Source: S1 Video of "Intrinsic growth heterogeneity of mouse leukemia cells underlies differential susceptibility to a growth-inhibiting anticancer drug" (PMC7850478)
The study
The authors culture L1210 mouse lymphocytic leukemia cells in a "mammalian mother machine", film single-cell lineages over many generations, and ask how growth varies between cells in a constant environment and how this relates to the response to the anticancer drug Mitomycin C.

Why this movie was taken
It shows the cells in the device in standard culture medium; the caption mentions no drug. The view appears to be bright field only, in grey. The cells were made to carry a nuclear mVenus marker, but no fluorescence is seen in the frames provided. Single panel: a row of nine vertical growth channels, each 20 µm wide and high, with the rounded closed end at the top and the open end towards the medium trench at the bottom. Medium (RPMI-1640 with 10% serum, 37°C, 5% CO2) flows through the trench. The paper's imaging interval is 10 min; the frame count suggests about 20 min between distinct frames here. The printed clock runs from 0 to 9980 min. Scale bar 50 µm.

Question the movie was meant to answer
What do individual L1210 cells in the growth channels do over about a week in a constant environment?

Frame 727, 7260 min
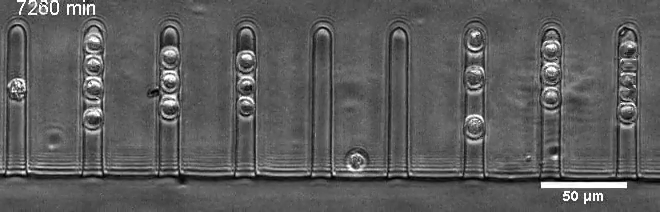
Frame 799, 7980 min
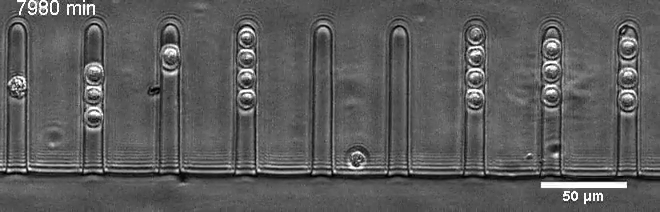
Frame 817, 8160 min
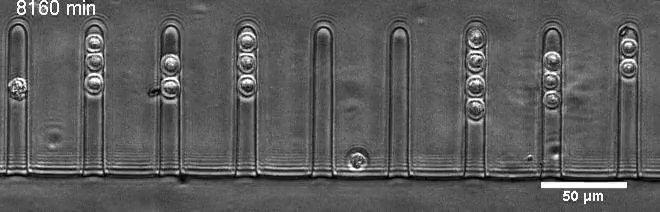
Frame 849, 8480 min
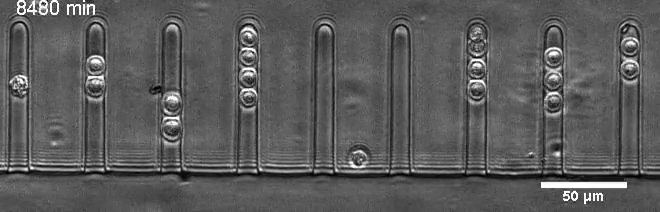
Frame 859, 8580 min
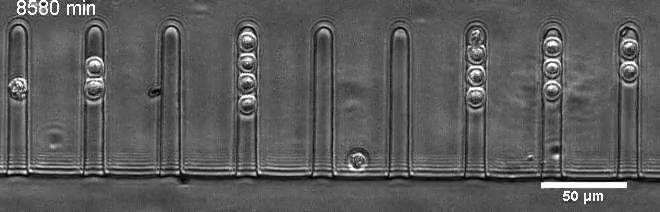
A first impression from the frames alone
Slow cycling appears late in two lineages and recurs over generations while a neighbour keeps its pace. Seen: the inner cells of the second and last channels first cycled in about 9-10 h, then lengthened to about 11-16 h after about 7300 min, with two successive cycles of about 15-16 h each at the end. The fourth channel stays near 9 h, on the same trench. Inference: this could be an inherited slow state (size, damage, epigenetic or metabolic) or a channel-local change in supply or confinement. A persistent switch in growth rate in constant medium is directly relevant to whether pre-existing heterogeneity shapes drug response.

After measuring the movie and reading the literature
Two cell lines slow down, a neighbour does not
In unchanging medium, 2 of 5 leukemia cell lines that could be followed lengthen their division cycle late in the week, from about 9-10 hours to 14-16 hours over two or three successive cycles, while another keeps dividing every 9 hours; the paper already reports slow cycling that persists over generations, and this movie cannot say whether the cause lies in the cells or in their channels.

What could not be tested comes first. Cells within a channel are all close kin and no unrelated cell enters a slow channel, so this movie cannot separate inheritance from a local change. No nuclear signal is shown, so cycle phases are unknown. A test for slower growth within the same line came out negative.

The slowing itself is there. I registered the movie, laid out the channels frame by frame and zoomed into doubtful moments. Of five scoreable lines, two lengthen late. Channel 9 divided every 10.1 +/- 0.6 h for eleven cycles, then took 13.8, 15.5 and 15.8 h. Channel 2 divided every 9.0 +/- 0.4 h for nine cycles, then took 11.2, 16.0 and 15.2 h. Channel 4 stayed at 9.0-9.3 h and channel 3 at 8.3-10.2 h; channel 8 was slightly slow, 11.5-12.7 h. The change-point test gives p=0.006, 0.03, 0.66 and 0.15 for channels 9, 2, 4 and 3. Corrected for five lines, only channel 9 holds.

What speaks for a cell-borne state: both lines had cycled fast in the same channel for days, so fixed channel shape alone is not enough, and channel 2 had cycled in 9 h with equally few cells. One channel 2 sister took 11.2 h beside its 16-h sister. What speaks against: the two onsets lie within about 200 min; in channel 9 the one completed sister was slow too, which a local change also predicts; and in drug-free S2 two adjacent channels look slow together, one with a 16-h cycle and one undivided for 14.7 h or more by eye. I put the paper's slow state at about 55% and a passing local or shared change at about 30%.

The source paper makes slow cycling its headline: long-tailed generation times, mother-daughter correlation 0.62, memory over about ten generations, and lineages slow for several generations. Fig 1D shows lines that lengthen part-way. S2 Fig treats the generation-time series as stochastic. S1 Fig shows stable pH in the trench, not inside single channels. The authors state the same caveat about channel effects. Inherited cycle speed and spontaneous slow cycling are in print for other cells.

I therefore judge the observation right for two of five lines, the inherited reading possible but undecided here, and the phenomenon already reported. What is left is two worked examples of a dated step, not a new finding.

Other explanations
1. Time-varying local or shared change (medium exchange, debris, products of dying cells), about 30%. For: onsets close together; channel 9 kin all slow; channel 8 slightly slow; two adjacent channels slow together in S2; sick cells in channel 2 from about 9480 min. Against: channels 3 and 4 steady; sisters in channel 2 differ; slowing precedes the sick cells by about 2000 min; debris at the top of channel 9 is present from the first frame.

2. Chance clustering of long cycles, chosen after looking, about 10%. For: channel 2 does not survive correction for five lines. Against: channel 9 does, and no earlier interval in either line exceeds 11.5 h.

3. Decline ahead of death, about 4%. For: granular neighbours in channel 2. Against: both innermost cells divide at the end of the film.

4. Missed divisions or swapped cells, about 1%. Not seen on zoom at the doubtful moments.

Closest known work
PMC7850478 (source, opened) is the nearest: same cells, device, medium and phenomenon, with far larger counts. Left as new: only the dated step in two named lines of S1, which is an example rather than a finding.

PMC7018508 (opened passages): cycle speed and size inherited over several generations in neuroblastoma and ES cells; other cells, and correlation patterns.

PMC6433297 (opened passages): spontaneous slow cycling in human cells (p21-high, CDK2-low), heritable beyond one generation, about 3 weeks to re-equilibrate after sorting.

PMC4729820 (opened passages): L1210 lineages on chip with interdivision times and kin similarity of transcripts; no slow switch in the passages read.

PMC9822260, PMC12271079, PMC10628298: seen in search only, not opened.

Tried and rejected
Ring-template size fitting failed. The edge-to-edge length trace is unreliable in packed phases and gave negative or flat slopes in several cycles, including one of channel 9's late three. My first version said slow cells grow more slowly; that compared channel 2 with channel 4 only, and the within-line test does not support it. An innermost division in channel 2 at 7960 min and a 23-h cycle in channel 8 were rejected on zoom; both rest on reading cell size by eye. A check's S2 pictures were not shown.

